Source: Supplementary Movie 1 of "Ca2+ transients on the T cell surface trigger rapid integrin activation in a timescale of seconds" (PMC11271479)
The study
The authors use mouse T cells carrying a sensor for calcium just outside the plasma membrane (CEPIAexternal) and a FRET reporter of integrin αLβ2, and study what calcium at the cell surface does in T cell adhesion and homing.

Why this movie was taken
It shows the sensor in living animals. Splenic T cells labelled with Cell-tracer 647 (red) were injected into the tail vein of mice with imiquimod-induced psoriasis; skin venules of the anaesthetised mice were filmed by two-photon microscopy. Vessels are red (dextran Texas Red, CD31-Alexa Fluor 594). Columns: vessel and T cells; CEPIAexternal Em450 (blue); Em510 (green). The Em450/Em510 ratio is higher when external calcium is higher. Top row: raw volume, scale bar 50 µm, with a dashed box. Bottom row: rendered surfaces, apparently of the boxed vessel, scale bar 30 µm; in the sensor columns, spots are coloured by mean intensity (Em450 1200-2000, Em510 600-2600). The top-row clock reads 0:00.000 in both first and last frames; the frame interval is not stated for this movie.

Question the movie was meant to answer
How do the two sensor signals on T cells behave as the cells travel in skin venules?

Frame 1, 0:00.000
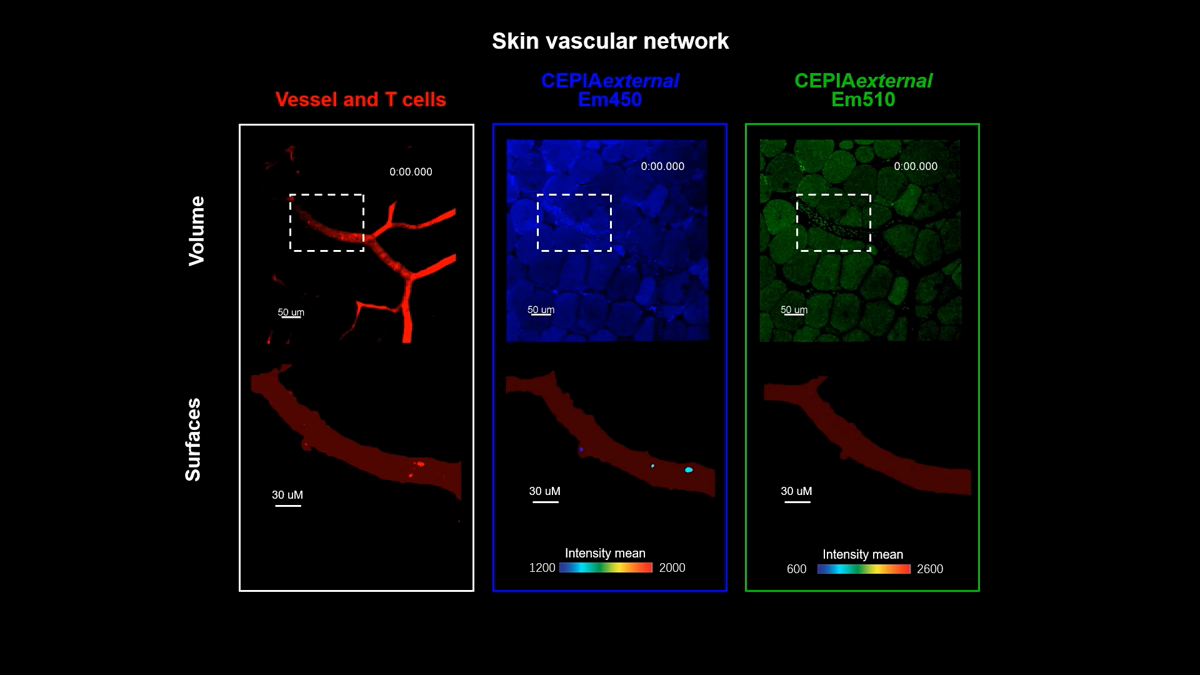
The system is an inflamed skin venule carrying transferred T cells past its endothelial wall. The branching vessel, outlined by dextran in the plasma and CD31 on endothelium, runs between large, rounded, closely packed cells that are probably adipocytes. Their broad signal in both sensor channels is most likely autofluorescence, which adipocytes are known to give under two-photon excitation (PMC4974509).

In venules generally, selectins slow T cells into rolling, then chemokine signals activate integrins. Extended β2 integrins support slow rolling and their high-affinity form supports firm arrest (PMC8417109). Integrin ligand-binding domains depend on divalent cations, so calcium just outside the membrane could influence these steps. CEPIAexternal probes that layer: calcium binding favours Em450 over Em510, so the two must be compared on the same cell.

At this first moment, only a few Cell-tracer-positive objects lie in the boxed segment, mostly near one end and one at the wall. The rendered Em450 spots lie in roughly similar places at low to lower-middle intensity, while no Em510 spots are rendered. Calcium-bound sensor would look like this, but the raw Em510 image already has speckles along this vessel, surface thresholds differ, and the rendered columns are out of step in time. The mismatch is therefore no measure of calcium. One frame cannot tell flowing, rolling and arrested cells apart.

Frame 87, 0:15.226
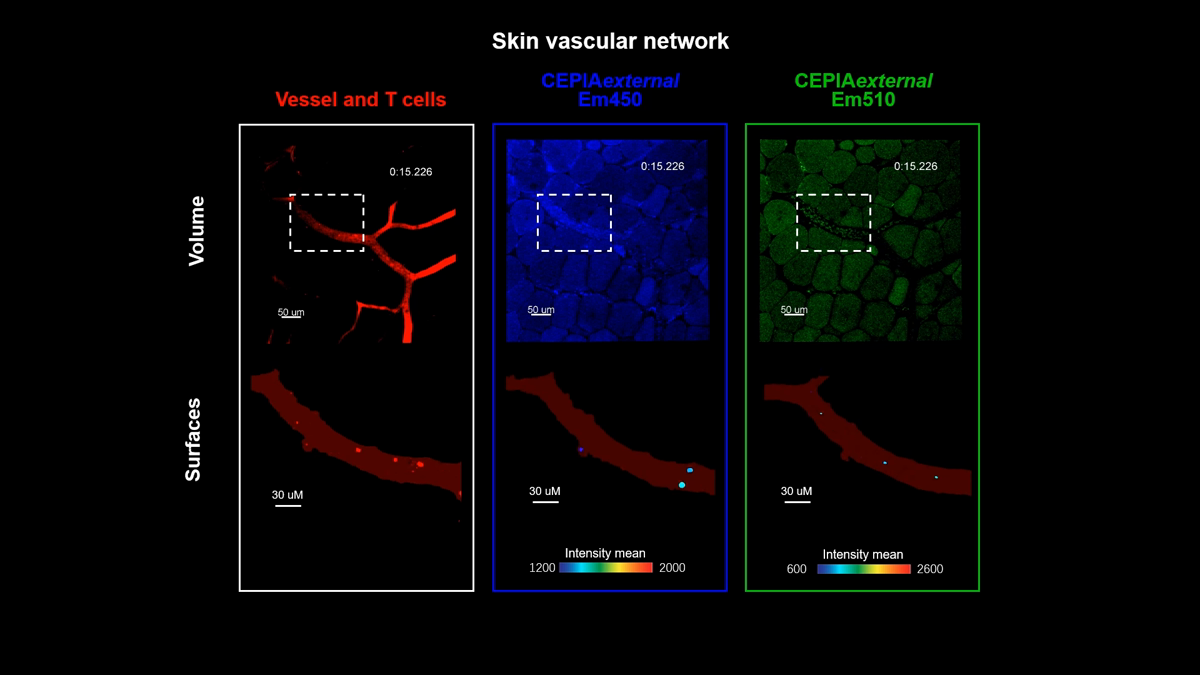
The venule now holds two T cell populations: a few retained, others rolling through. Tracer-positive cells advance step by step from the junction side toward the forked end at about 20 µm/s, slow enough for wall interaction rather than free flow. An Em450-positive cell enters at about 13 seconds and moves about 40 µm along the wall in two seconds, the same gait. Selectin tethers would give such rolling, probably with partly extended αLβ2.

The end object and the wall site stay put, each with an Em450 spot. That fits arrest, but the rendered images are still for the first 5 to 8 seconds, so retention is shown for roughly 7 to 10 seconds rather than 15, and a fixed autofluorescent structure could look the same.

Small, low-intensity Em510 spots first appear at about 12 seconds, and three are present now, none clearly over the two stationary objects. The rendered columns are out of step, so these spots cannot be matched to tracer or Em450 partners at the same moment, and no difference in surface calcium between cells can be read from them. No calcium change within one cell is shown.

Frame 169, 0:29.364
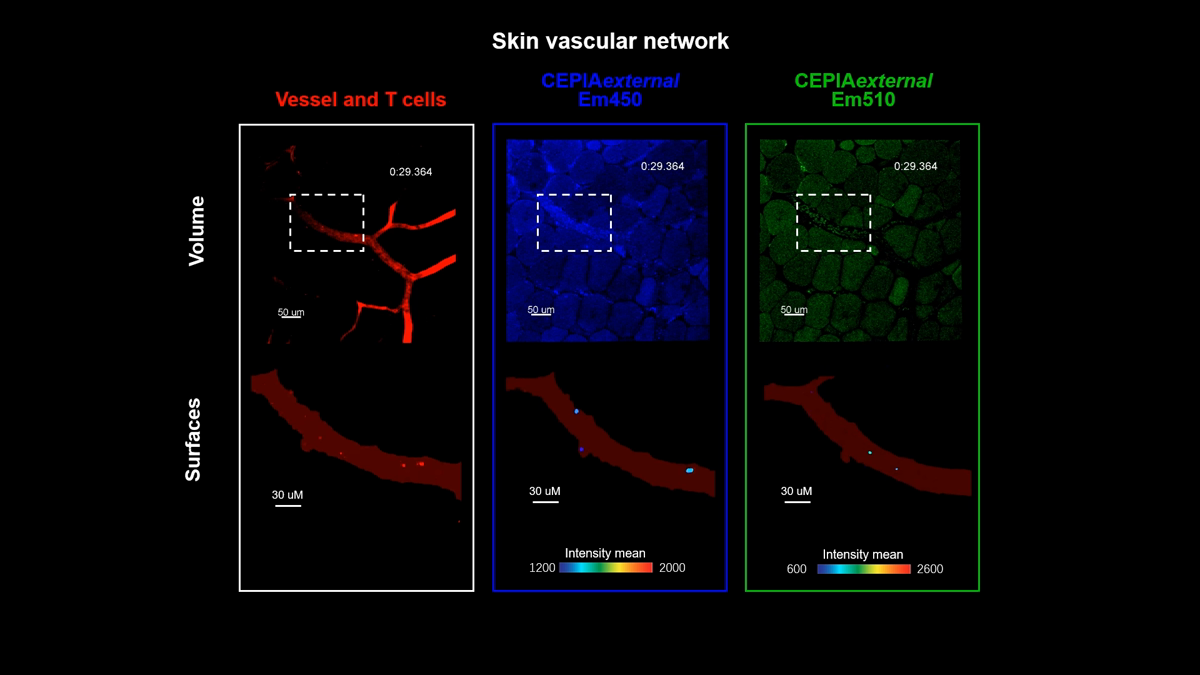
T cells in this venule now show rolling, brief pausing and retention. The Em450-positive cell that entered at 13 seconds keeps moving along the wall and reaches about 80 µm from its entry point by 17 seconds, a mean of 18 µm/s over five successive positions, then is lost. Three tracer-positive cells also cross much of the segment at about 25 µm/s, all toward the forked end. Repeated short steps along one path identify them as single cells under continuous wall contact, as expected of selectin-dependent rolling; loss of the sensor spot could mean detachment or dimming.

The end and wall objects hold position for another 14 seconds, which strengthens the case for firm attachment or a fixed structure. A new Em450 spot appears by 27 seconds and holds through 29 seconds, perhaps a cell pausing.

Em510 spots remain few and small. Most shift between samples, although a faint one flickers at the wall site from about 27 seconds. Separate thresholds and unsynchronised columns prevent a ratio being read, so whether these cells carry mostly calcium-bound sensor stays open.

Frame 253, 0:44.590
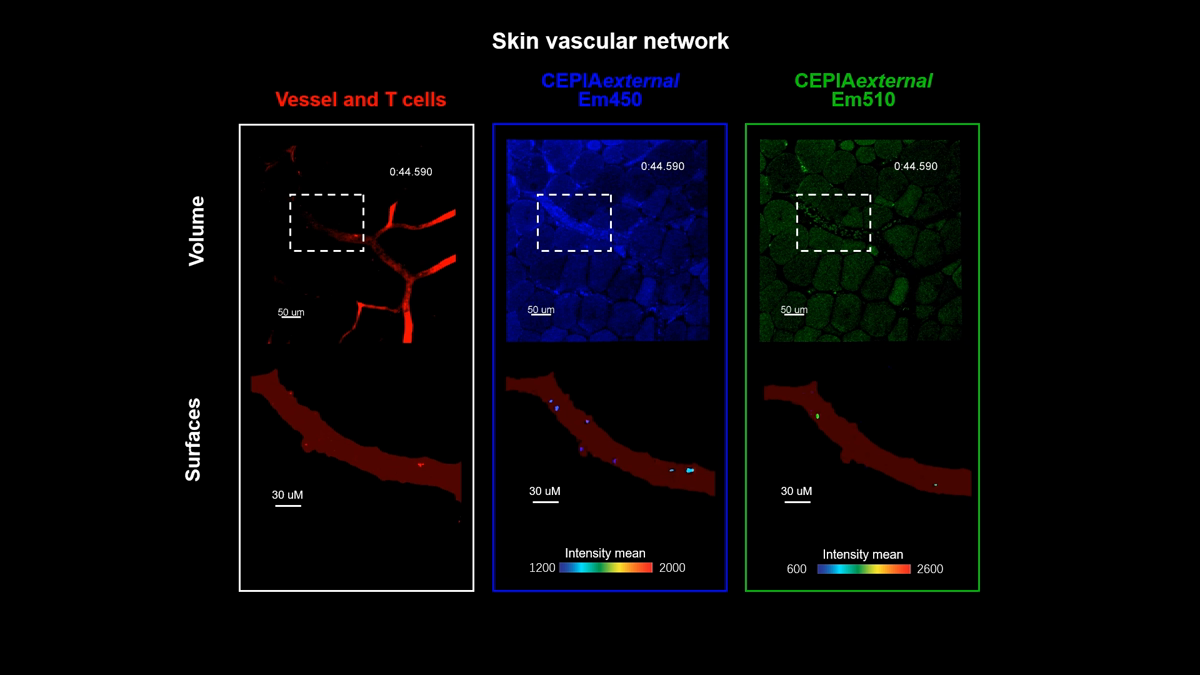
T cells keep rolling in from the junction side while others begin to accumulate, and one retained site now gives both sensor signals. The bright Em450 spots near the end cell from about 35 seconds are mainly arrivals: one advances about 35 µm in two seconds, and one halts beside the end cell for about five seconds before it is lost. The tracer rendering now repeats the Em450 roll of 13 to 17 seconds along the same path about 24 seconds later. The roller was therefore a labelled T cell, and the tracer column simply lags, so a missing partner at one moment says little about identity.

The wall and end objects hold on, longer than a roller would stay. The Em450 spot of 27 seconds lasts until about 33, as expected of a brief, reversible tether. Another Em450 site toward the dim vessel end persists from 33 seconds and gains an immediate neighbour by 40; a lower-wall site also appears at about 39 seconds and stays. These look like new arrests.

A persistent Em510 spot overlies the dim-end site and brightens to mid-scale while Em450 stays low on its own scale. Less calcium-bound sensor could do this, but the columns are not synchronous. Dextran fades in the boxed vessel and trunk while the side branches stay bright.

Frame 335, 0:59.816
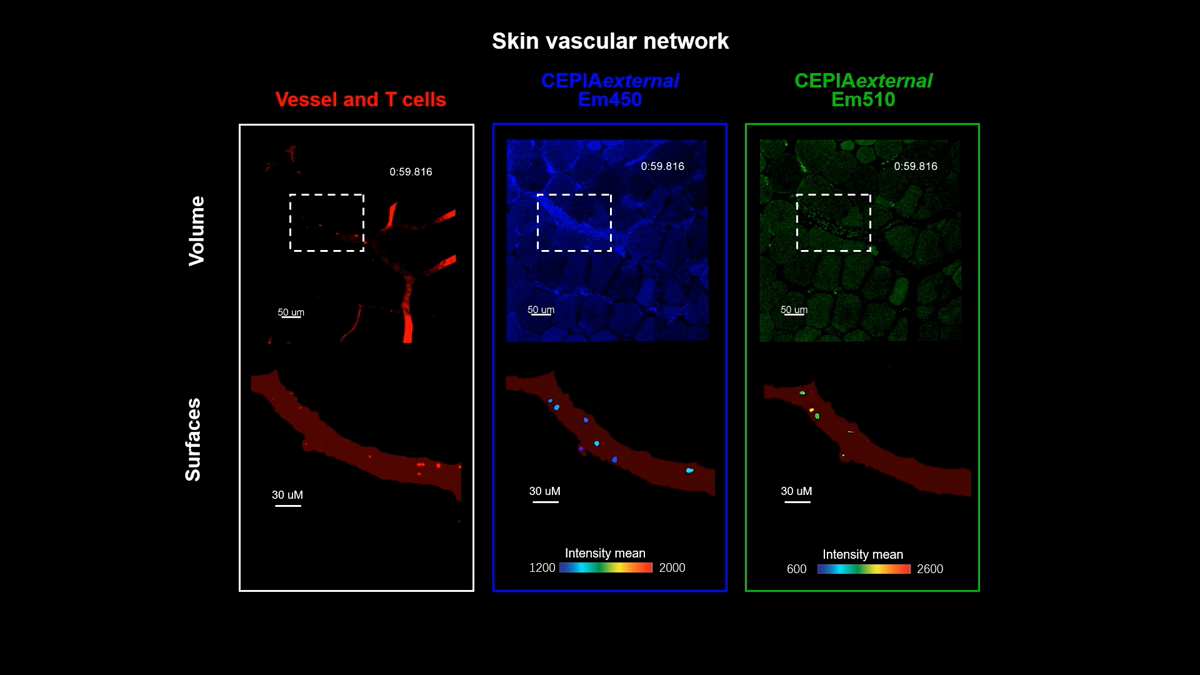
T cells keep rolling in and arresting along this venule, and more retained sites now give both sensor signals. An Em450-positive cell appears between the wall and end sites at about 51 seconds, creeps some 10 µm over several seconds and is stationary by 58: a slow-rolling or crawling cell coming to rest. Nearby, another Em450 spot jumps about 38 µm in one second, too fast for a firmly held cell. Further cells thus arrive at the wall as others stop.

Em510 spots overlie both members of the Em450 pair near the dim end, and one appears at the vessel tip from about 54 seconds. The wall site still gives an Em510 spot only intermittently, while the end site holds with Em450 alone.

Em450 rises at several sites as Em510 strengthens, so a calcium fall, which should move them oppositely, is not shown. Tracer objects near the end site resemble the Em450 arrivals seen about 24 seconds earlier, so their lack of an Em450 partner now reflects the lagging tracer column, not a sensor below threshold.

Dextran also fades through the trunk and inner branches, most simply by bleaching of plasma that is replaced too slowly, though poor filling could contribute.

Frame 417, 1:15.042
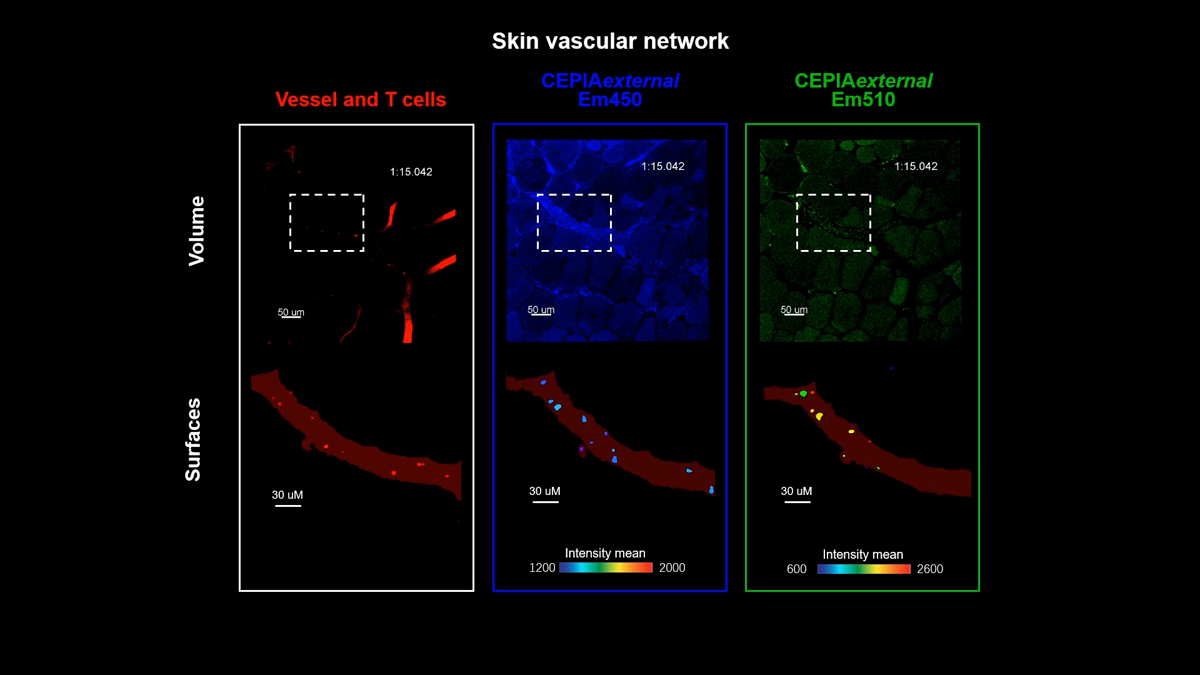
Retained T cells now occupy most of the dim half of this venule, and Em510 is strengthening at several of these sites. A persistent Em450 spot at the vessel tip, from about 62 seconds, aligns with an earlier Em510 site. At the mid-vessel site, Em510 grows from a sliver to an upper-mid-scale spot after about 67 seconds while Em450 stays in the lower part of its scale. That could mean less calcium-bound sensor, but Em510 flickers, thresholds differ and the columns are not shown at the same moment, so a calcium fall is not established. The end site still gives Em450 alone.

Retention is not permanent: the Em450-positive cell that came to rest near the wall site by 58 seconds shrinks after 72 seconds and is then lost, probably by detachment or dimming.

Tracer objects now lie at the dim-end pair and the mid-vessel site, repeating the Em450 arrangement of about 24 seconds earlier. This strongly supports these sites as labelled T cells rather than fixed autofluorescence.

Dextran fades further at the junction. The adipocytes keep their positions but have dimmed steadily in both sensor channels, as photobleaching would do, so a large depth shift is less likely. Slow plasma exchange would favour both bleaching and retention, but flow is not measured.

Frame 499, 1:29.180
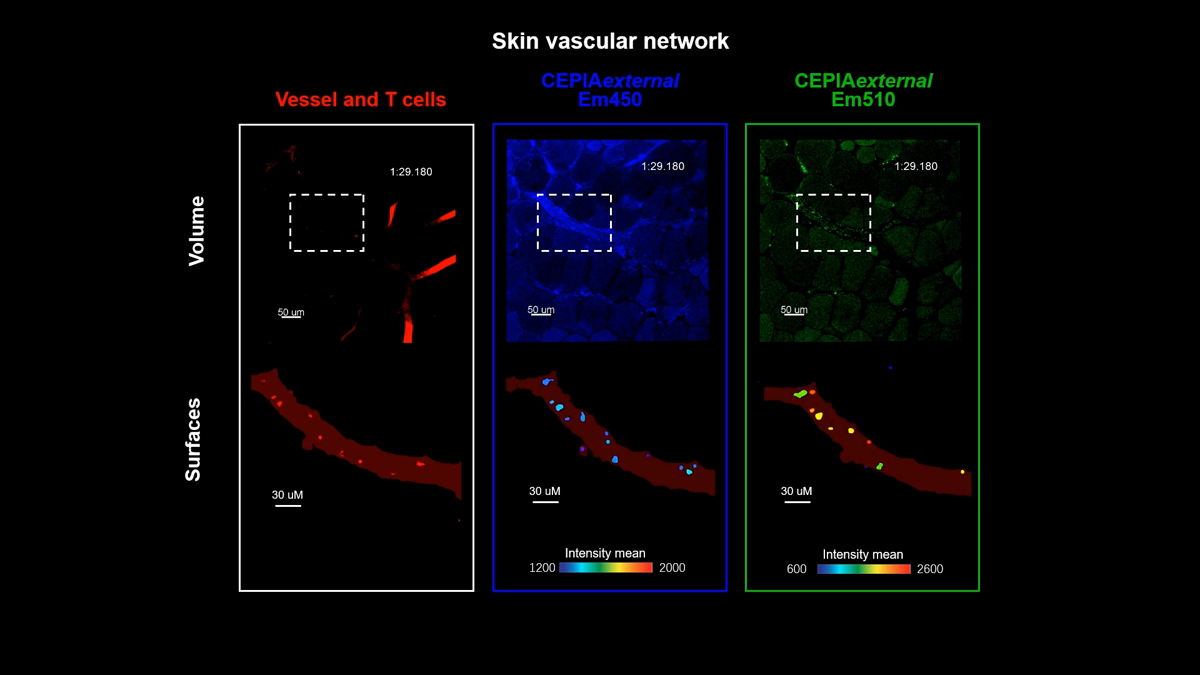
A rolling T cell crosses the venule and meets the retained group. An Em450-positive cell enters at the junction end as this interval opens and moves along the wall toward the forked end, about 125 µm in 5.5 seconds, or 23 µm/s. It is last seen by about 1:20, drawn out beside the mid-vessel cells. A second Em450 spot ahead of it moves at roughly 34 µm/s. Both move stepwise, as repeated tethering and release would produce; whether the first stopped or dimmed is unclear.

Another small Em450 spot appears between the pair and the mid-vessel site at about 79 seconds and stays for 10 seconds, gaining an aligned Em510 spot by 89. Tracer objects remain beside the pair and one lies near the tip, supporting T cell identity there. The tip signal lengthens in both channels; a cell spreading or a second arriving could do this.

Near the lower wall, Em510 grows from a speck to mid-scale while Em450 stays low. A cell beside the end site has become persistent in Em450, and from about 82 seconds a strong Em510 spot lies over it. Less calcium-bound sensor on retained cells could explain both, but without a synchronous ratio it remains a guess.

Dextran refills one side branch up to the junction while the boxed venule stays dark, which favours uneven plasma supply over a uniform depth shift.

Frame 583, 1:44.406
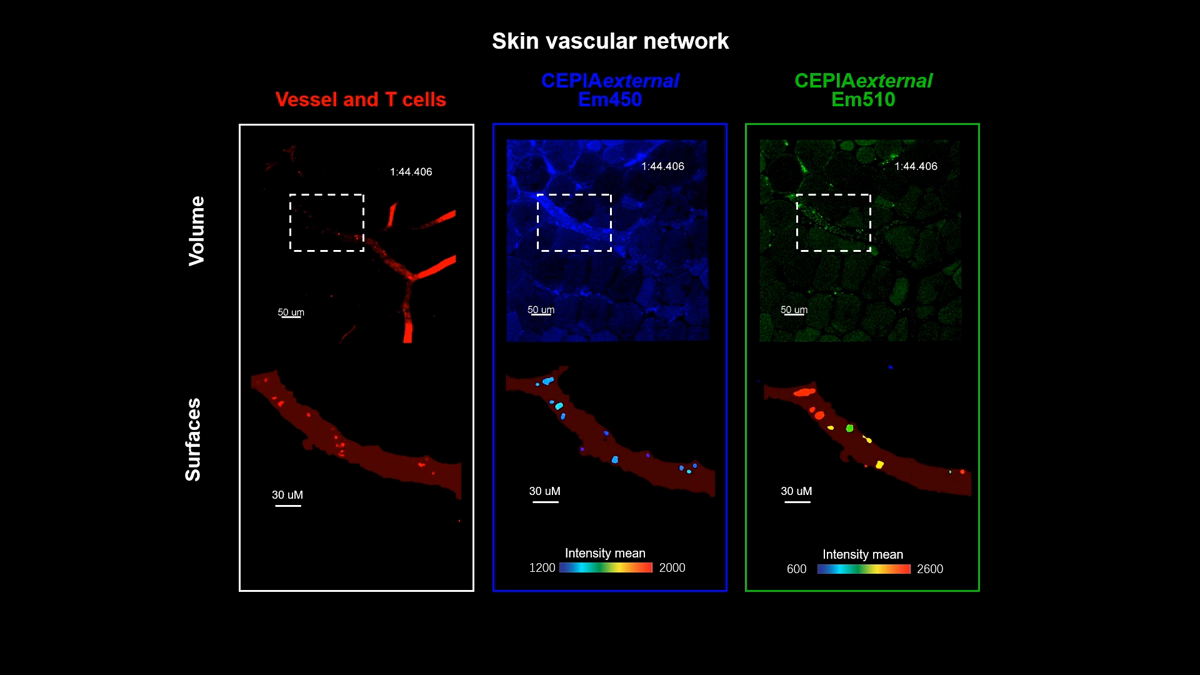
The retained T cells brighten further in Em510, most strongly at the dim end. The tip site climbs from mid-scale to the top of the Em510 range over 15 seconds, and the pair follows, while their rendered Em450 stays in the lower part of its scale. Less calcium-bound sensor could do this. However, raw Em450 along the vessel also rises, toward display saturation, and Em510-bright spots in the tissue outside the venule gain in parallel, so part of the increase may be changing background.

The mid-vessel site loses its rendered Em450 spot from about 1:35 to 1:38 while Em510 persists at mid-scale. The two columns are not shown at the same moment, so this is not evidence of opposite changes in one cell; dimming across the Em450 threshold or movement of the cell, which had shifted a few micrometres, would suffice.

Dextran progressively refills the trunk from the junction to the box edge, its grainy shadows probably blood cells, suggesting fresh plasma is again being supplied. It has barely entered the boxed segment, and most cells hold their sites. The tracer objects clustered mid-vessel repeat Em450 positions seen about 24 seconds earlier, so they are probably cells already there rather than new arrivals.

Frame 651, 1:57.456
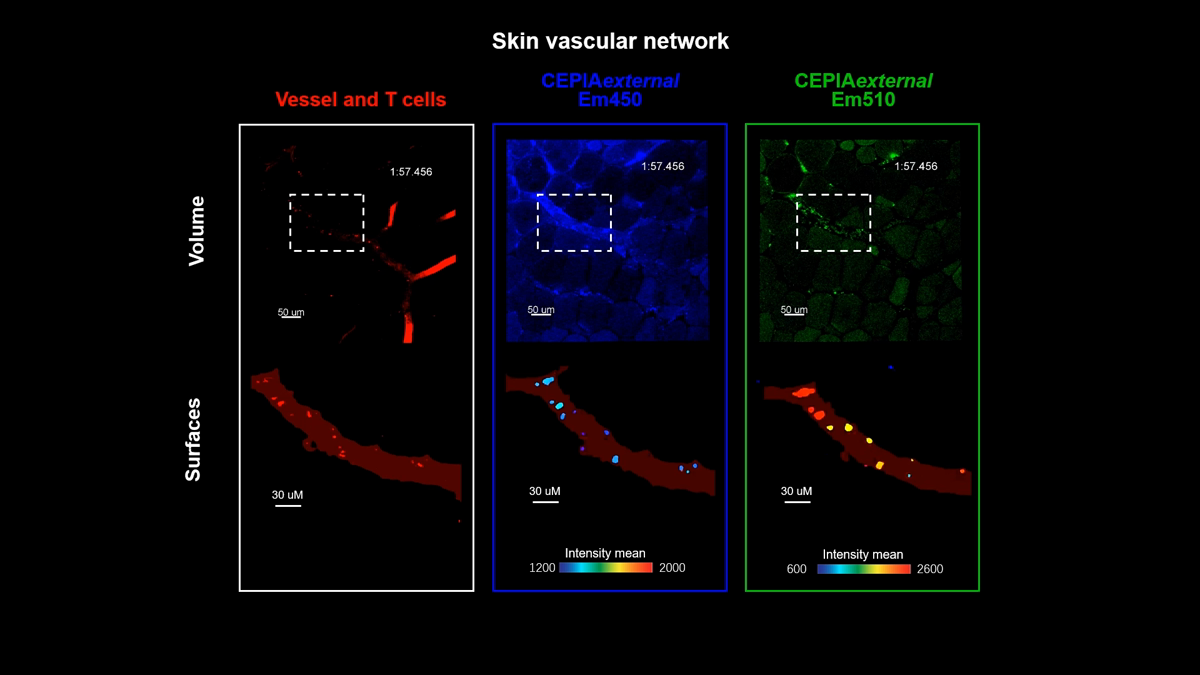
The venule's plasma supply falls again while its sensor signal keeps rising. Dextran drains from the trunk and the branch below the junction, reversing much of the refill, whereas the raw Em510 image brightens along the boxed vessel at the tip, the mid-vessel site and the end region. Bright Em510 spots in the tissue outside the venule gain too, so the rise is not specific to T cells. Less calcium-bound sensor on retained cells remains possible, but a shared background or light-induced change could contribute.

The rendered cells say little about retention here. Their Em450 image stops changing at about 1:46, and the tracer and Em510 images at about 1:50, so the apparently settled pattern after that is a still image. Until then most sites hold, with tracer objects at the tip, the pair and the mid-vessel region. The mid-vessel Em510 steps up by about 1:46, and a faint Em450 spot appears near the same place as that image stops; neither can be called lasting.

Intermittent plasma supply would lower shear and favour adhesion, but this interval cannot test whether the cells held through the drainage.

